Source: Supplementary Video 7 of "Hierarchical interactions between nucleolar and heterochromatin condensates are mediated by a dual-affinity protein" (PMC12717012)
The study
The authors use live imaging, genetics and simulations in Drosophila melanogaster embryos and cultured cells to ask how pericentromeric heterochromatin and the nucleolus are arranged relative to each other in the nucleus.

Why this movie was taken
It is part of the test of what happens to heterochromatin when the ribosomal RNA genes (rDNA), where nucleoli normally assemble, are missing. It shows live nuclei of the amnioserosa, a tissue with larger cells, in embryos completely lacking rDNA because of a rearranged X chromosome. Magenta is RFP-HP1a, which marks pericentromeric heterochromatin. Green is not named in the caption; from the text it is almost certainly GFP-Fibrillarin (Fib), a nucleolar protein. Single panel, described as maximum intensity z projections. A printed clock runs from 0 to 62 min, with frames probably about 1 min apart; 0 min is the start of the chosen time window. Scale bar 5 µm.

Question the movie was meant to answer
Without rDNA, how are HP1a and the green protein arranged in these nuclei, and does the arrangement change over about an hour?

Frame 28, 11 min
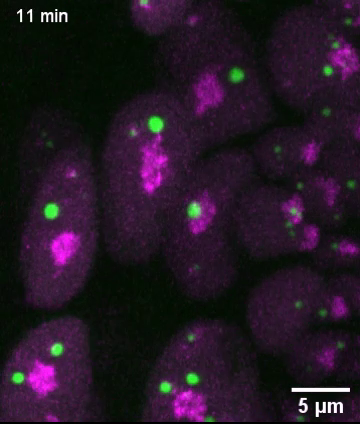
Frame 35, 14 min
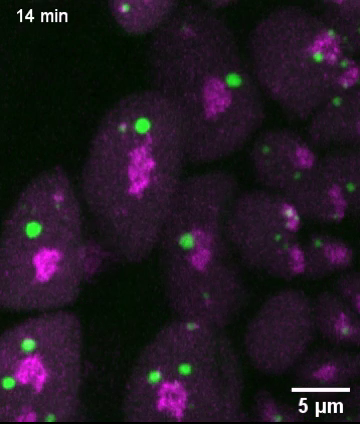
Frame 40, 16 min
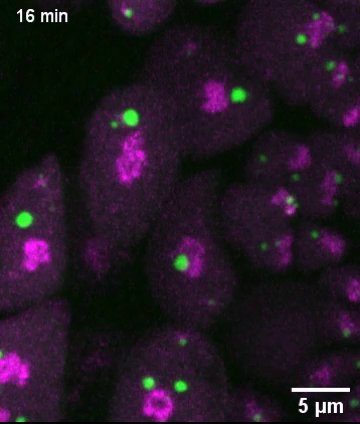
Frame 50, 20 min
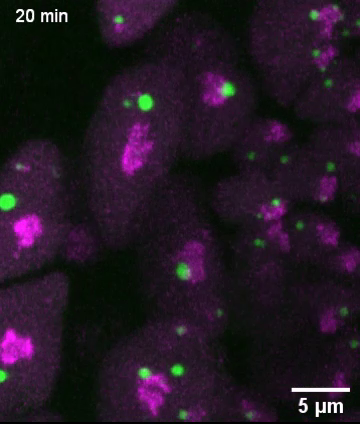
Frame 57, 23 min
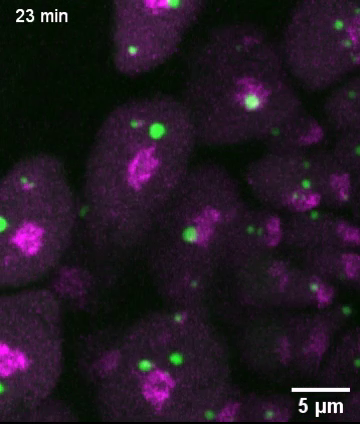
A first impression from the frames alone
Heterochromatin opens into rings whose cavity is not filled by Fibrillarin, at different times in different nuclei. HP1a domains change from compact to ring-like while the bright Fibrillarin droplets remain outside. The lowest nucleus already looks ring-like by 14 min, the large nucleus entering from beyond the central one by about 31 min, and the central and elongated nuclei mainly by 43 min. The nucleus above the central one stays solid. The staggered timing argues against a field-wide imaging change. The cavities look similar in size, around 1 µm, suggesting that a particular body grows inside HP1a. The notes infer from the paper's Pit movie that a Pit-containing body could be the filler, so nucleolar components may split: Fibrillarin outside, another component inside. Alternatives are an unlabelled repeat cluster or RNA.

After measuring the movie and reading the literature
Heterochromatin opens into rings without ribosomal genes
In one fly embryo with no ribosomal RNA genes, the compact heterochromatin opened over an hour into clear rings without Fibrillarin in four of seven measured nuclei; the paper already reports such rings and shows that another nucleolar protein, Pit, fills the hole, so little is new.

In this one embryo lacking ribosomal RNA genes, four of seven measured nuclei turn a compact heterochromatin domain into a clear ring whose hole has no Fibrillarin. I scored hole depth at 63 distinct time points. It rose to between 0.24 and 0.62 in those four, while a neighbour never showed a hole in 52 frames, so noise or a field-wide change is not the cause. Two of the four opened without losing HP1a brightness.

Three nuclei do not fit the full description. The elongated one is only weakly hollow. The one above the central nucleus stays solid. In the middle-right nucleus bright Fibrillarin lies over the hole in 15 of 20 hole frames; HP1a stays fairly bright there, and a projection cannot tell overlap from embedding. Cavity widths also differ, about 0.4 to 0.7 µm at half depth.

The timing is uneven: one nucleus by about 10 minutes and a cluster near 33-38, each shifting by some 10 minutes with smoothing. The Pit movie weakens the idea that this marks different start times. In its three full-length tracks Pit brightens at 29, 37 and 38 minutes, but a sustained hole appears at 46, 69 and 52, and two of seven bright-Pit tracks never hold a visible hole. A ring is thus a late and orientation-dependent sign of the body inside. The lowest nucleus does lead consistently, so some real variation remains possible.

The filler proposed by the first reader is right according to the paper, and Video 9 agrees: Pit collects at the hole. Growth is the wrong picture. Pit starts mixed with HP1a, then brightens about 2.5-fold and rounds up while its area halves. That Pit fills or causes the holes in this movie is untested, because Pit is unlabelled and I had no depth data or depletion of Pit in such embryos.

The core finding is not new. The source cites this very movie for void emergence, shows slices and orthogonal views, excludes Fibrillarin, DNA, H3K9me2 and prominent RNA, simulates the same state and identifies Pit inside. Its preprint says the same. What I did not find there is onset in single nuclei and the one nucleus with Fibrillarin over its domain. Both rest on one or two nuclei. A 3D movie with HP1a, Fibrillarin and Pit together would settle them.

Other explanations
1. Field-wide focus change, bleaching or compression (under 3%). Against: one nucleus stays solid in the same frames; two opened without losing brightness.
2. Dent or chance arrangement of lobes in projection (about 5% for the four persistent rings; perhaps half for the elongated nucleus). Against: the paper's slices and orthogonal views show a hole. I could not test depth here.
3. Repeat DNA or RNA as filler (about 3%). Against: voids negative for DAPI, H3K9me2 and prominent propidium iodide signal, in fixed tissue, not these nuclei.
4. Fib fills the hole. Rejected for four clear rings and the weak elongated one (1 of 112 frames above 0.1). Not excluded in 1 of 7, middle right: Fib covers the HP1a centre for about 25 min, but HP1a there is still 0.56-0.78 of peak. About 60% overlap in depth, 40% embedded. The paper's −rDNA simulations do place Fib inside when its attraction to the void protein is raised.
5. Staggering mainly from view angle or shape (about 65%). For: hole seen in only 0.11-0.90 of bright-Pit readings per track; 2 of 7 bright-Pit tracks never hold a hole. Against: the lowest nucleus leads consistently for about 25 min.

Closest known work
PMC12717012 (source, opened): same movie, same rings, Fib outside, Pit inside. Left over: onset in single nuclei, and one nucleus with Fib over its domain.
PMC10571612 (preprint of the same work, passages opened): stepwise change of compacted PCH with a progressively larger void lacking Fib and Modulo; Pit puncta inside. Same finding.
Falahati and Wieschaus (cited in the source; not found by search, not opened): per the source, Pit-rich domains form in −rDNA cycle 14 embryos.
Searches gave no closer paper.

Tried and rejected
Absolute onset: shifts by about 10 min with smoothing in Video 7. In Video 9 my first threshold gave 45-48 min for the three full tracks, a stricter one 46-69, so hole onset is not robust. A solid-looking nucleus as proof of no void: rejected, since bright Pit often has no projected hole. Similar cavity size in every nucleus: not supported. Video 6 as +rDNA control: rejected, small and noisy; the measure seldom found the Fib-containing hollows expected there. My earlier draft's Fib test had left out the nucleus below; now included.

